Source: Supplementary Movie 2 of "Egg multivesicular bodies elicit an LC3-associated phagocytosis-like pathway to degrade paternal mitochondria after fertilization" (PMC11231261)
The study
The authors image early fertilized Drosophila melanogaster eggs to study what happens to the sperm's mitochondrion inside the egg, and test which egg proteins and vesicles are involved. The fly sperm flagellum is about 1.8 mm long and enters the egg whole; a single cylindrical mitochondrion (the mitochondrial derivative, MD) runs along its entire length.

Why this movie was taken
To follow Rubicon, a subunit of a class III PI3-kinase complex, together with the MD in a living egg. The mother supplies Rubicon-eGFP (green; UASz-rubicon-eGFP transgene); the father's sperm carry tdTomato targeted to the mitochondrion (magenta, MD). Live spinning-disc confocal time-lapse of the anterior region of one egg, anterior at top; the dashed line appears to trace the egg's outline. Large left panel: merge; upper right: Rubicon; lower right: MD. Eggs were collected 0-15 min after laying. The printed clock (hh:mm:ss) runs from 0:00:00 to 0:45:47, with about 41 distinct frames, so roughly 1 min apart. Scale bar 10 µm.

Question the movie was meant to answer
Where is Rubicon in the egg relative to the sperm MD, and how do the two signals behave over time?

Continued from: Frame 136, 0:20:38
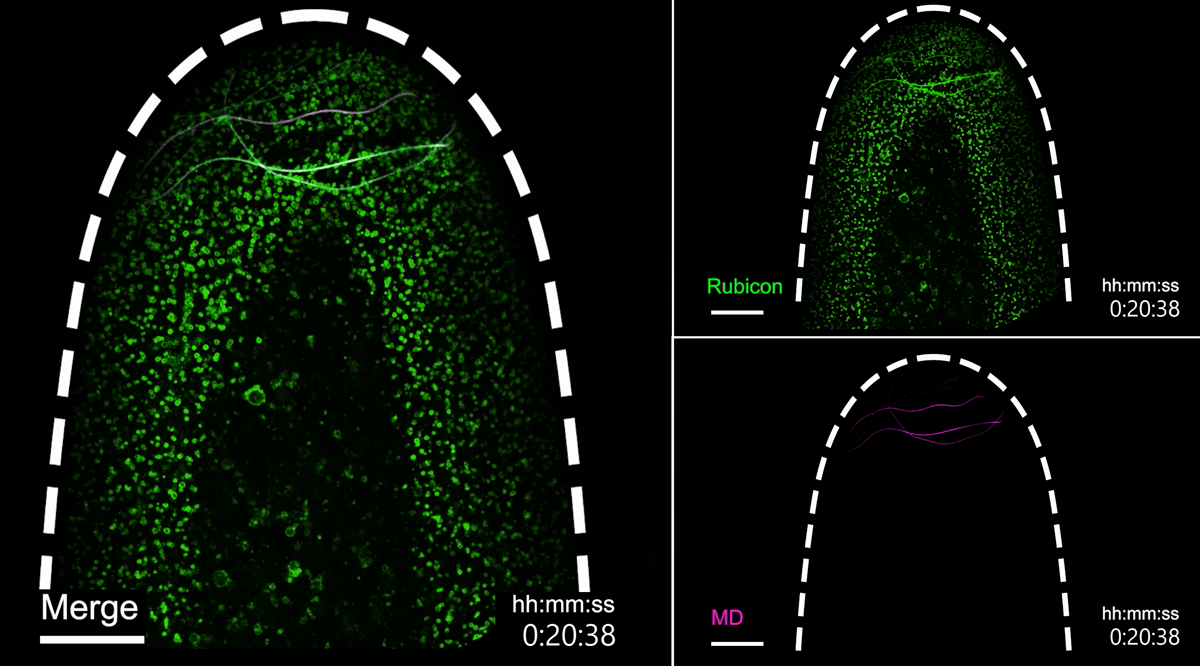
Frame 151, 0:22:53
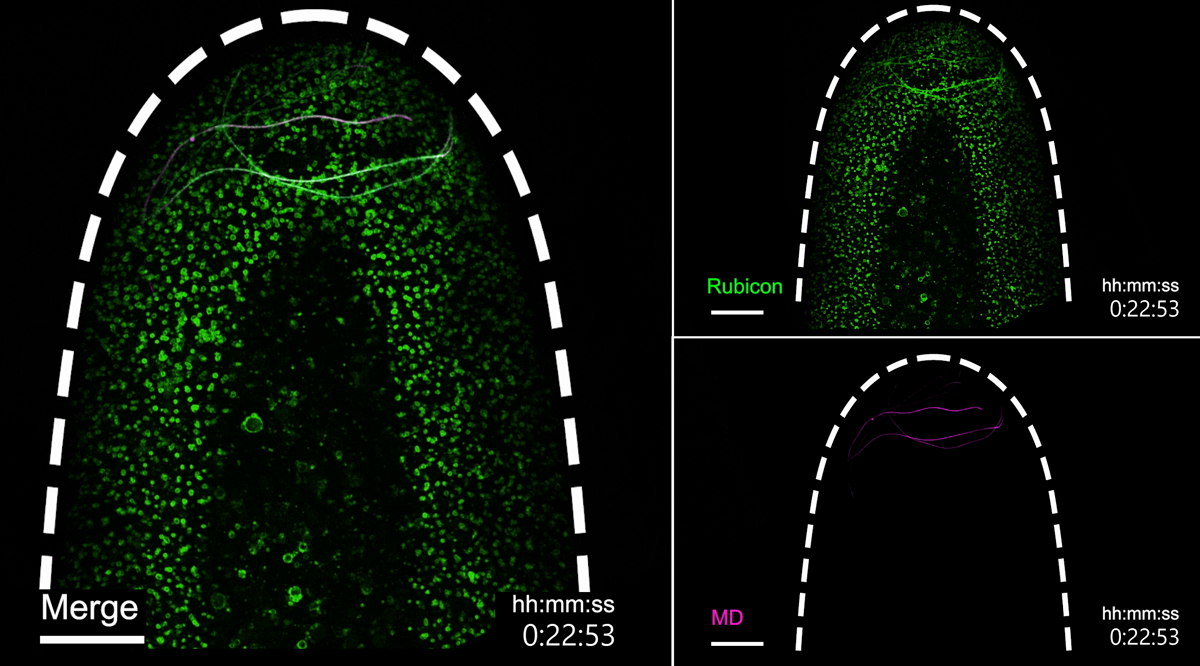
The deeper cytoplasm has reversed direction, while the flagellum near the pole is bent but keeps its Rubicon coat. The large Rubicon-ringed compartment in the core retreats about 2.5 µm posteriorly and the vesicles on both flanks about 4.5 µm, whereas the bottom of the loop moves less than 1 µm. Core and flanks had advanced together and now go back together, so this is bulk back-and-forth movement along the egg's axis, weaker in the anterior cap.

Rubicon still traces the lower strand and loop through their new bends at nearly the same strength. The loop's MD, however, has become clearly fainter than that of the other two lengths. The upper strand remains mostly MD signal, and its left end has swung posteriorly. A small bright MD spot now sits on it; a faint spot lay just beside the strand at 0:20:38. It could be a kink seen edge-on, a local swelling or a small MD piece against the strand, and the strand shows no break there.

A faint MD stretch reappears beside the left flank, and tip strands are again visible, supporting movement through the imaged volume rather than degradation.

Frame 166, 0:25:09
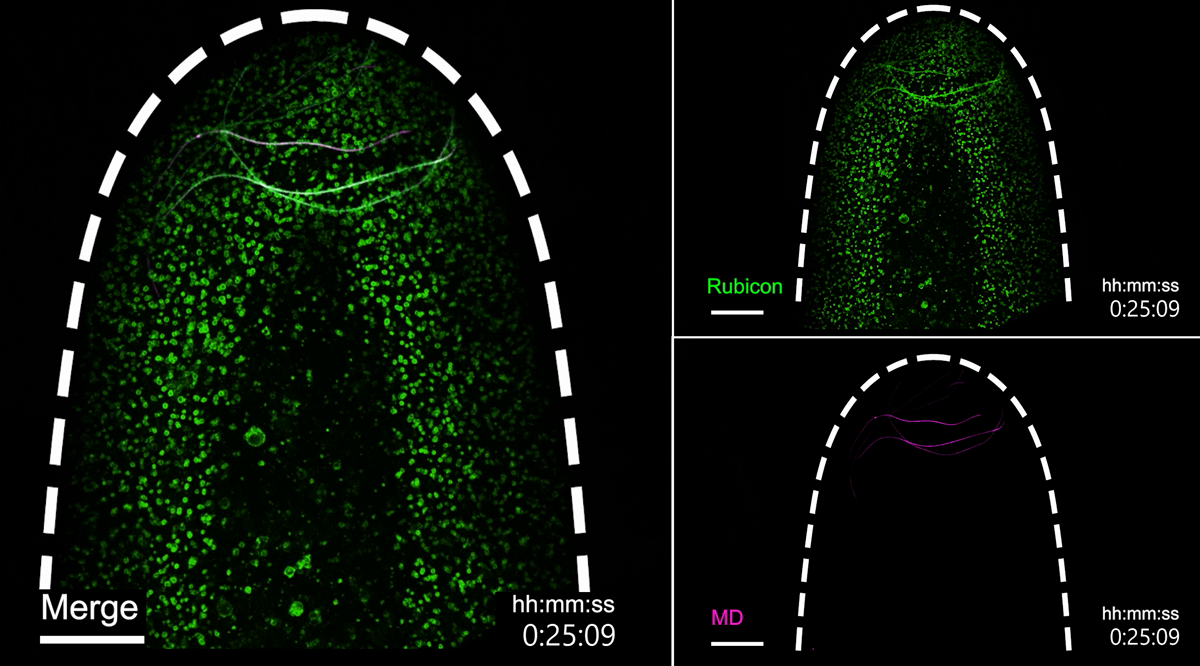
The loop's MD is fading inside a coat that stays put. Since 0:16:01 the loop has lost more than a third of its MD signal while its Rubicon has not fallen; over the same time the upper strand, with the thinnest coat, lost less than a tenth and the lower strand slightly more than a tenth. A depth change should dim both signals on the loop, and bleaching should dim every strand alike, so local loss of MD content under the Rubicon coat is the better reading. The MD still shows no break. Ring-shaped vesicles abut the lower strand and loop and give the coat a studded outline, though crowding alone could produce that.

The retreat now includes this part of the flagellum: the large Rubicon-ringed compartment and the bottom of the loop both shift about 1.2 µm posteriorly, so cap and core move together. Vesicles also fill in the front of the vesicle-poor core. The upper strand bends unevenly: its middle sags by more than 2 µm while its left shoulder, where other turns cross it, moves less. The bright MD spot stays on the shoulder, so it is a persistent feature.

The faint MD stretch beside the left flank is longer and nearly aligns with the descending left arm, making a turn of the coil more likely than a detached fragment.

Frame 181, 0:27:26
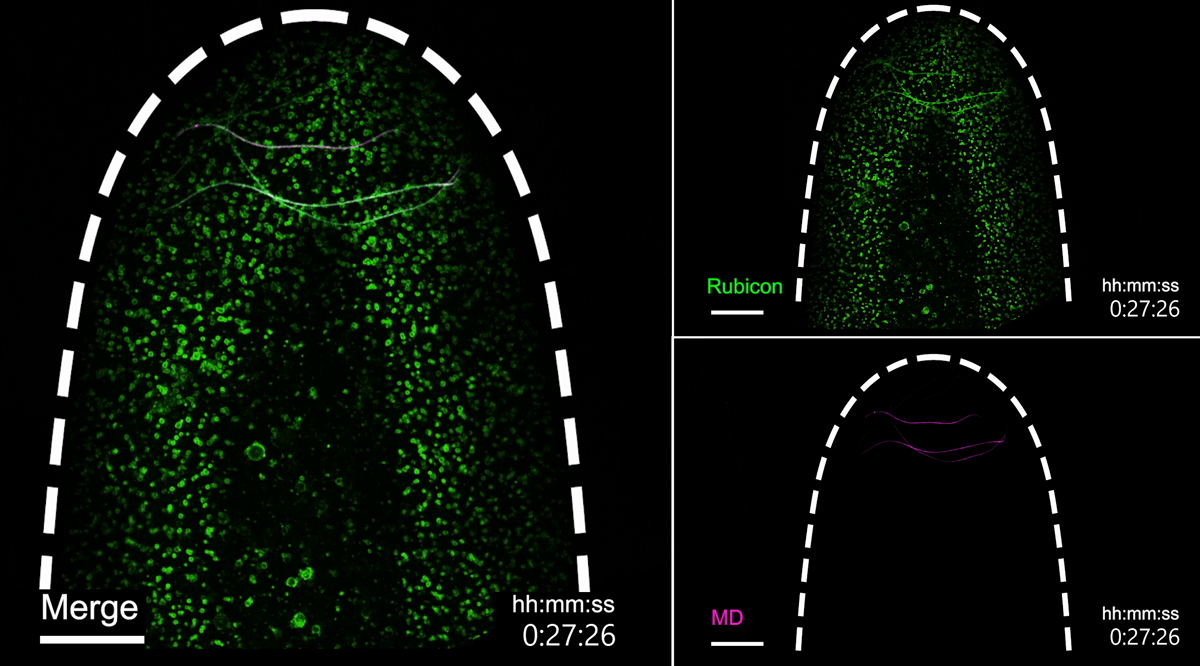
The cytoplasm keeps retreating from the pole, but the flagellum nearest the pole does not follow. The large Rubicon-ringed compartment and the bottom of the loop both move about 1.3 µm posteriorly again, and the lower strand's right end drops about 2 µm. The upper strand's middle barely moves and its left shoulder rises slightly, so the space between the coil's turns widens. Posterior flow is therefore probably weaker near the pole, or crossing turns hold the upper strand there.

Rubicon still lines the lower strand and loop, although less intensely. Both signals drop by about 10-20% on all three lengths and cytoplasmic vesicles dim too, so a focus change or bleaching is more likely than Rubicon release. The upper strand's paler look is not a gain of Rubicon, since both its signals fell slightly.

The tip strands, the descending left arm and the left-flank MD stretch have faded or vanished together, which suggests they left the imaged volume rather than being degraded. The visible strands remain unbroken, and the bright MD spot persists without a gap.

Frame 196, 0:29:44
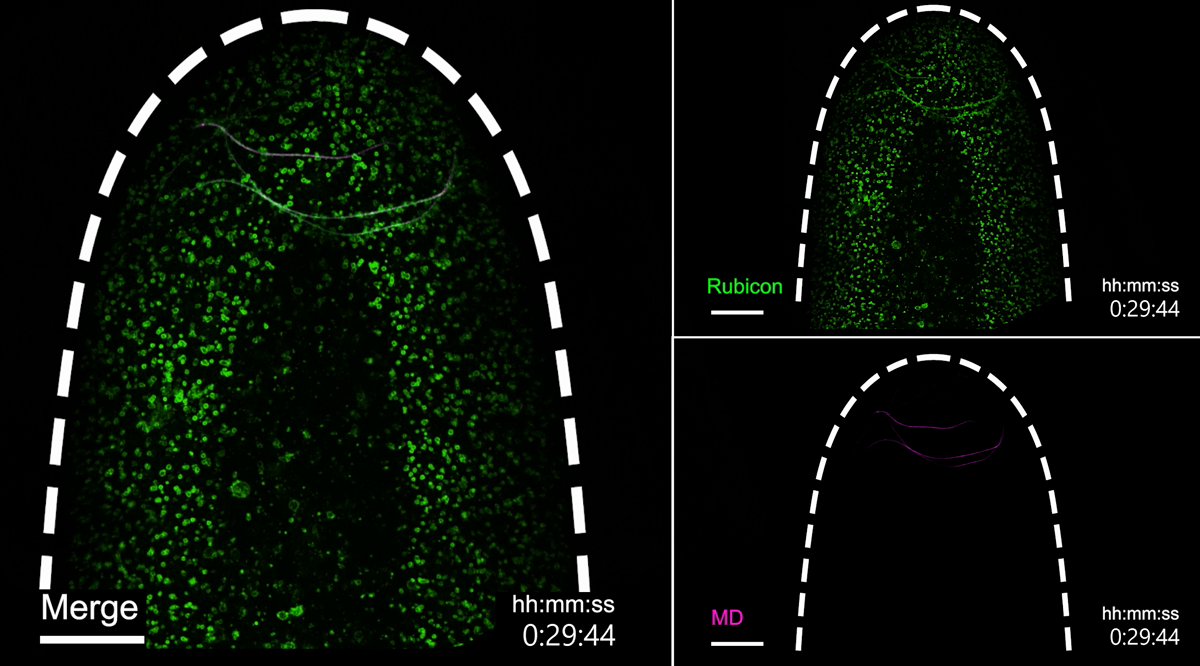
The egg's deep cytoplasm is retreating faster, and the drag falls off toward the pole. The large Rubicon-ringed compartment drops about 3.5 µm posteriorly and also moves toward the left flank, and the left vesicle cluster shifts the same way. The bottom of the loop and the lower strand move only about 1 µm, the upper strand's middle slightly less, and its left shoulder hardly at all. This gradient supports weaker flow near the pole, restraint of the shoulder by crossing turns, or both. The lower strand's right end bends into a smooth curve toward the pole, so the flagellum is flexing rather than breaking.

Rubicon still follows the lower strand and loop, with vesicles studding both lines. Both signals fall together, by roughly a quarter to a third on every strand, so depth change or bleaching is likelier here than selective loss of either. The loop's left part is nearly invisible in the MD channel but keeps a Rubicon line, which fits MD loss inside the coat, although the signal is weak. The bright MD spot is still present on the upper strand's shoulder, now close to the strand's visible end, which argues for a lasting swelling or particle over a passing kink.

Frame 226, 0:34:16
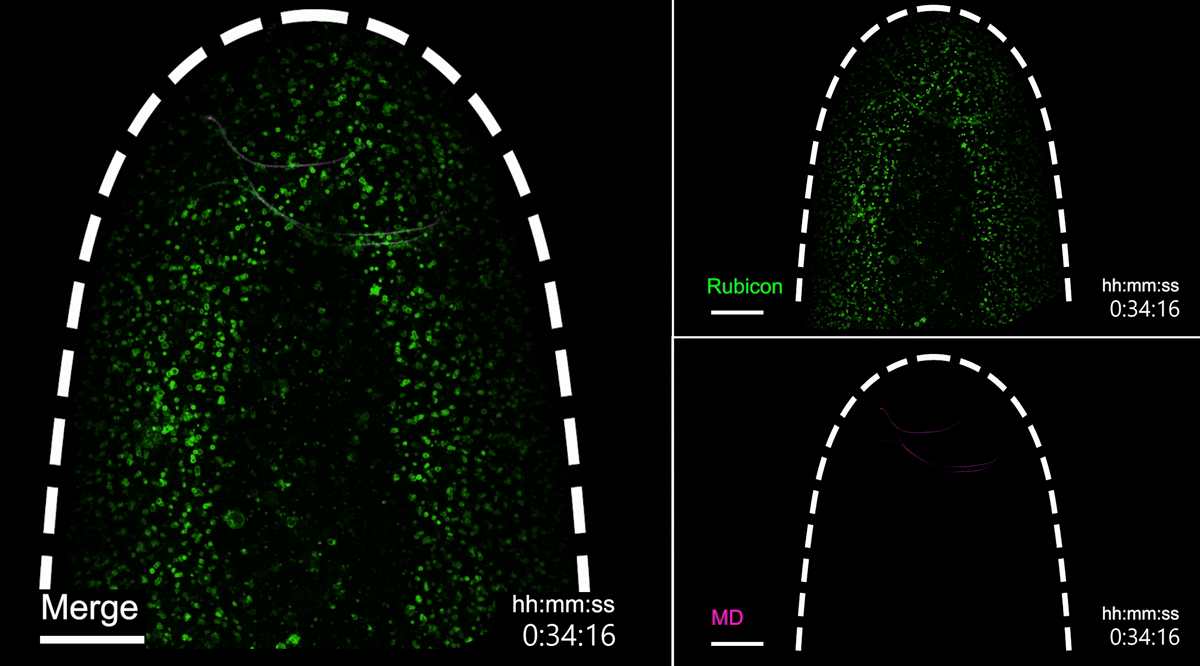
The Rubicon coat on the lower strand and loop is loosening. At 0:29:44 it formed two narrow lines; by 0:34:16 these have weakened and spread into a fuzzy band mixed with vesicles. Rubicon on the lower strand falls by more than 40% while its MD falls much less, so the strand turns whitish grey, and neighbouring vesicles stay fairly bright. General eGFP bleaching therefore explains this poorly. Rubicon may be leaving or the sheath opening out. The upper strand instead dims by about a third in both channels, as a depth change or bleaching would do, so both processes may be at work.

The MD also looks interrupted for the first time: at the lowest point of the lower strand and loop it almost disappears over about 3 µm, with much brighter stretches on both sides. This could be local MD loss or the deepest part of the bend leaving focus, because Rubicon is weak there too.

The deep cytoplasm stands still until 0:31:59 and then retreats again: the large Rubicon-ringed compartment drops almost 3 µm and the left vesicle cluster about as far. The lower strand sags about 1.5 µm toward the loop, which moves less than 1 µm, while the upper strand's left shoulder shifts slightly anteriorly. This deepens the upper strand's bend and again fits restraint or weaker flow near the pole.

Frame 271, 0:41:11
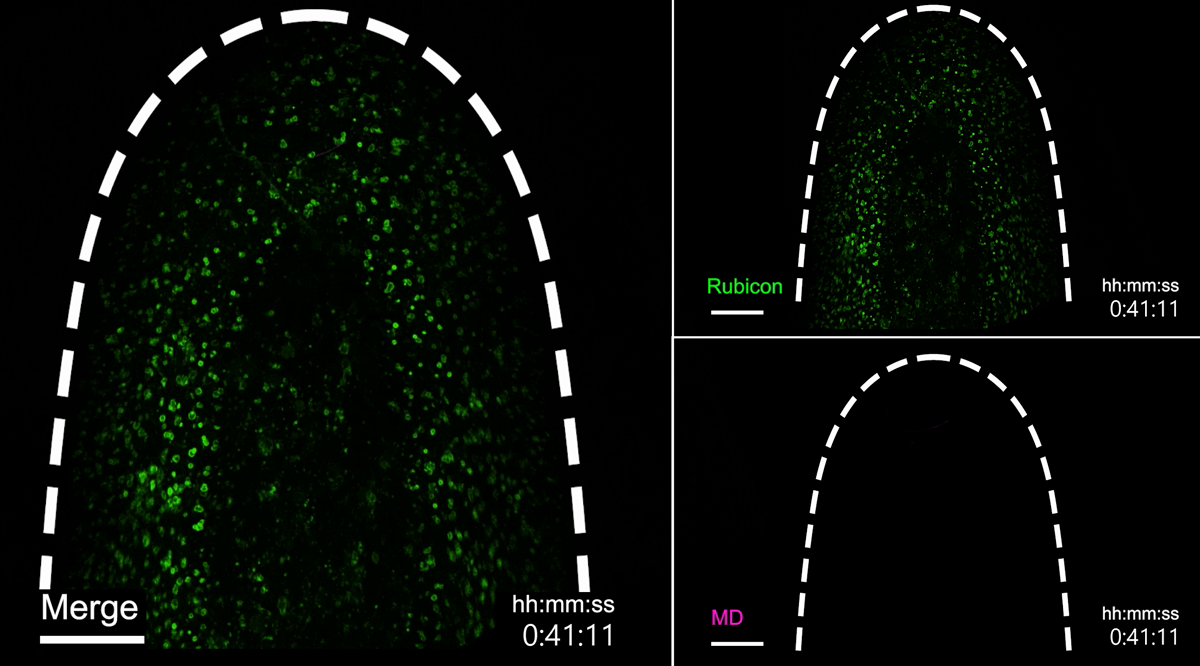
The flagellum's MD first separates into pieces and then almost vanishes. At 0:36:36 the MD along the lower strand and loop is split by a gap of about 4 µm, and the Rubicon beside the gap is a broad, fuzzy swelling rather than a line. By 0:38:53 the MD of the left arm is patchy and thinner; by 0:41:11 only a short pale piece of the upper strand stands out. Along the left arm, a continuous fuzzy Rubicon trace remains where the MD has dropped to near background. Rubicon therefore outlasts the MD signal there, as expected if the organelle is emptied inside its sheath, although tdTomato was already weak and may have bleached.

Rubicon on the coat fades too. Many vesicles stay bright, so general eGFP bleaching cannot explain that; either the sheath disperses or the flagellum is leaving the imaged depth. A depth change probably contributes, because the vesicles near the pole are sparser and irregular Rubicon compartments have appeared in the core. No MD fragments are seen inside free vesicles, so the gap alone does not prove fragmentation.

The posterior retreat also paused: a cluster on the core's right edge dropped about 2.5 µm by 0:36:36, then held steady until 0:38:53, while left-flank vesicles looked streaked, suggesting flow persisted there.

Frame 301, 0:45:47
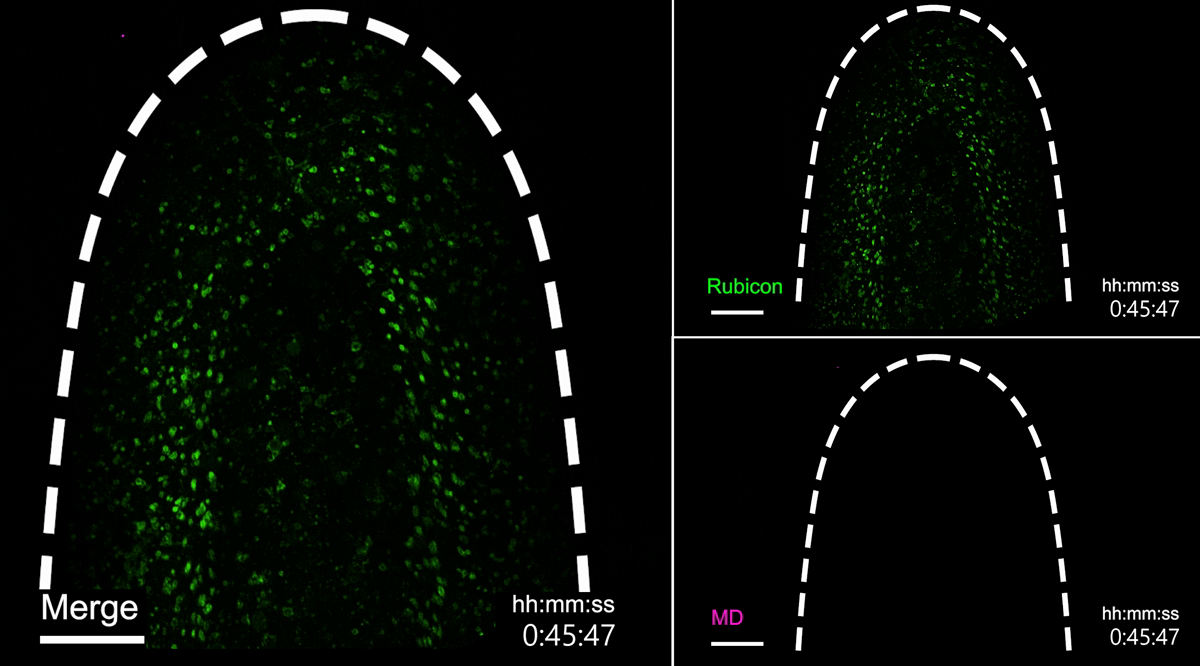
The flagellum is no longer recognizable in this part of the egg, while the cytoplasm around it is moving again. The last short MD piece is barely detectable at 0:43:29 and essentially gone by 0:45:47, and the fuzzy Rubicon trace fades too. Rubicon remains on many free vesicles, so the egg has not lost the protein generally, although vesicles are now much sparser near the pole than earlier and have thinned less on the flanks. Departure from the imaged depth may account for part of this late loss, because both signals and the polar vesicles decline together. In another egg of this study, without the Rubicon transgene, the MD also disappears within about 40 minutes, but becomes beaded first; such beads are not seen clearly here.

Flank vesicles shift about 3-5 µm anteriorly by 0:43:29, ending the long retreat. They are round then but elongated along the edges of the core by 0:45:47, probably smeared by renewed fast flow, as at 0:13:42. In early fly embryos, cortical contractions drive such flows, most prominently in nuclear cycles 4-6 (PMC10645513); their cause is not visible here.

Overall, the movie supports Rubicon lining a continuous MD from the first frame, thickening on part of it and travelling with it, and MD signal fading inside that coat, but it leaves the MD's final fate open.

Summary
A fertilized fly egg must dispose of the father's mitochondrial derivative (MD), which enters with the flagellum. In fly glia, Rubicon works with the Vps34 PI3-kinase complex in LC3-associated phagocytosis (PMC10227080); this movie shows only Rubicon's location. At 0:00:00 the MD is smooth and strongly labelled, and maternal Rubicon sits on scattered, often ring-shaped vesicles but already lines the two wavy strands thinly. By 0:16:01-0:18:20 the lower strand's Rubicon has about doubled and the loop's has risen several-fold, while the upper strand's stays almost constant. The coat follows the flagellum as cytoplasm moves it, mostly toward the pole until about 0:20, then backward. Meanwhile the core loses about two thirds of its vesicles, leaving vesicle-rich flanks. The MD dims throughout, but unequally: between 0:16:01 and 0:25:09 the loop loses over a third of its MD signal with its Rubicon coat unchanged, while the upper strand loses less than a tenth. From about 0:32 the coat loosens into a fuzzy, vesicle-studded band, a gap opens in the MD by 0:36:36, and by 0:45:47 the flagellum is no longer recognizable, although dimmer Rubicon vesicles remain.

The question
The movie answers "where" well: Rubicon is on vesicles throughout the anterior cytoplasm and lines the MD from the first frame. Bleed-through is excluded, because at 0:00:00 equally bright MD lengths carry very different Rubicon, and Rubicon then rises while the MD falls. Chance overlap is excluded because the lines match the MD's changing paths (0:18:20, 0:27:26). Over time, Rubicon builds up on an MD that looks continuous until about 0:34, so association precedes any visible break. MD loss under a persistent coat is supported on the loop up to 0:25:09, since depth would dim both signals and bleaching would dim all strands alike. The ending is less clear: after 0:25 both signals fall largely together, so depth, bleaching, sheath dispersal and degradation are mixed. No MD fragments are seen in free vesicles, and the movie does not show whether Rubicon is required.

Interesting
Rubicon coats one flagellum unevenly, and the MD fades most on the well-coated loop and least on the thinly coated upper strand (0:16:01 to 0:25:09). A thicker coat may speed MD breakdown, or position along the sperm may set both. I am fairly confident of the difference, less of its cause, since this is one egg and three lengths. Test: trace whole flagella in 3D, with head and tail marked, and relate local Rubicon to local MD loss, with and without Rubicon.

The coat is a smooth line at first, then studded with ring-shaped vesicles (0:25:09) and finally a fuzzy swelling beside an MD gap (0:36:36). Vesicles may fuse into a wrapping sheath that later opens out. Super-resolved views in this study show Rubicon-positive membrane enclosing MD segments and vesicles holding MD pieces beside the flagellum, which fits. Confidence in this sequence here is moderate at this resolution. Test: correlative electron microscopy, plus membrane and PI3P reporters.

Rubicon vesicles are cleared from a central core from the first minutes and stay on its flanks (0:18:20), while core and flanks move forward and back together. Flow or yolk may sort vesicles, perhaps affecting their supply to the flagellum. The pattern is clear, the function speculative. Test: image yolk, nuclei and vesicles together, and block cortical contractility.

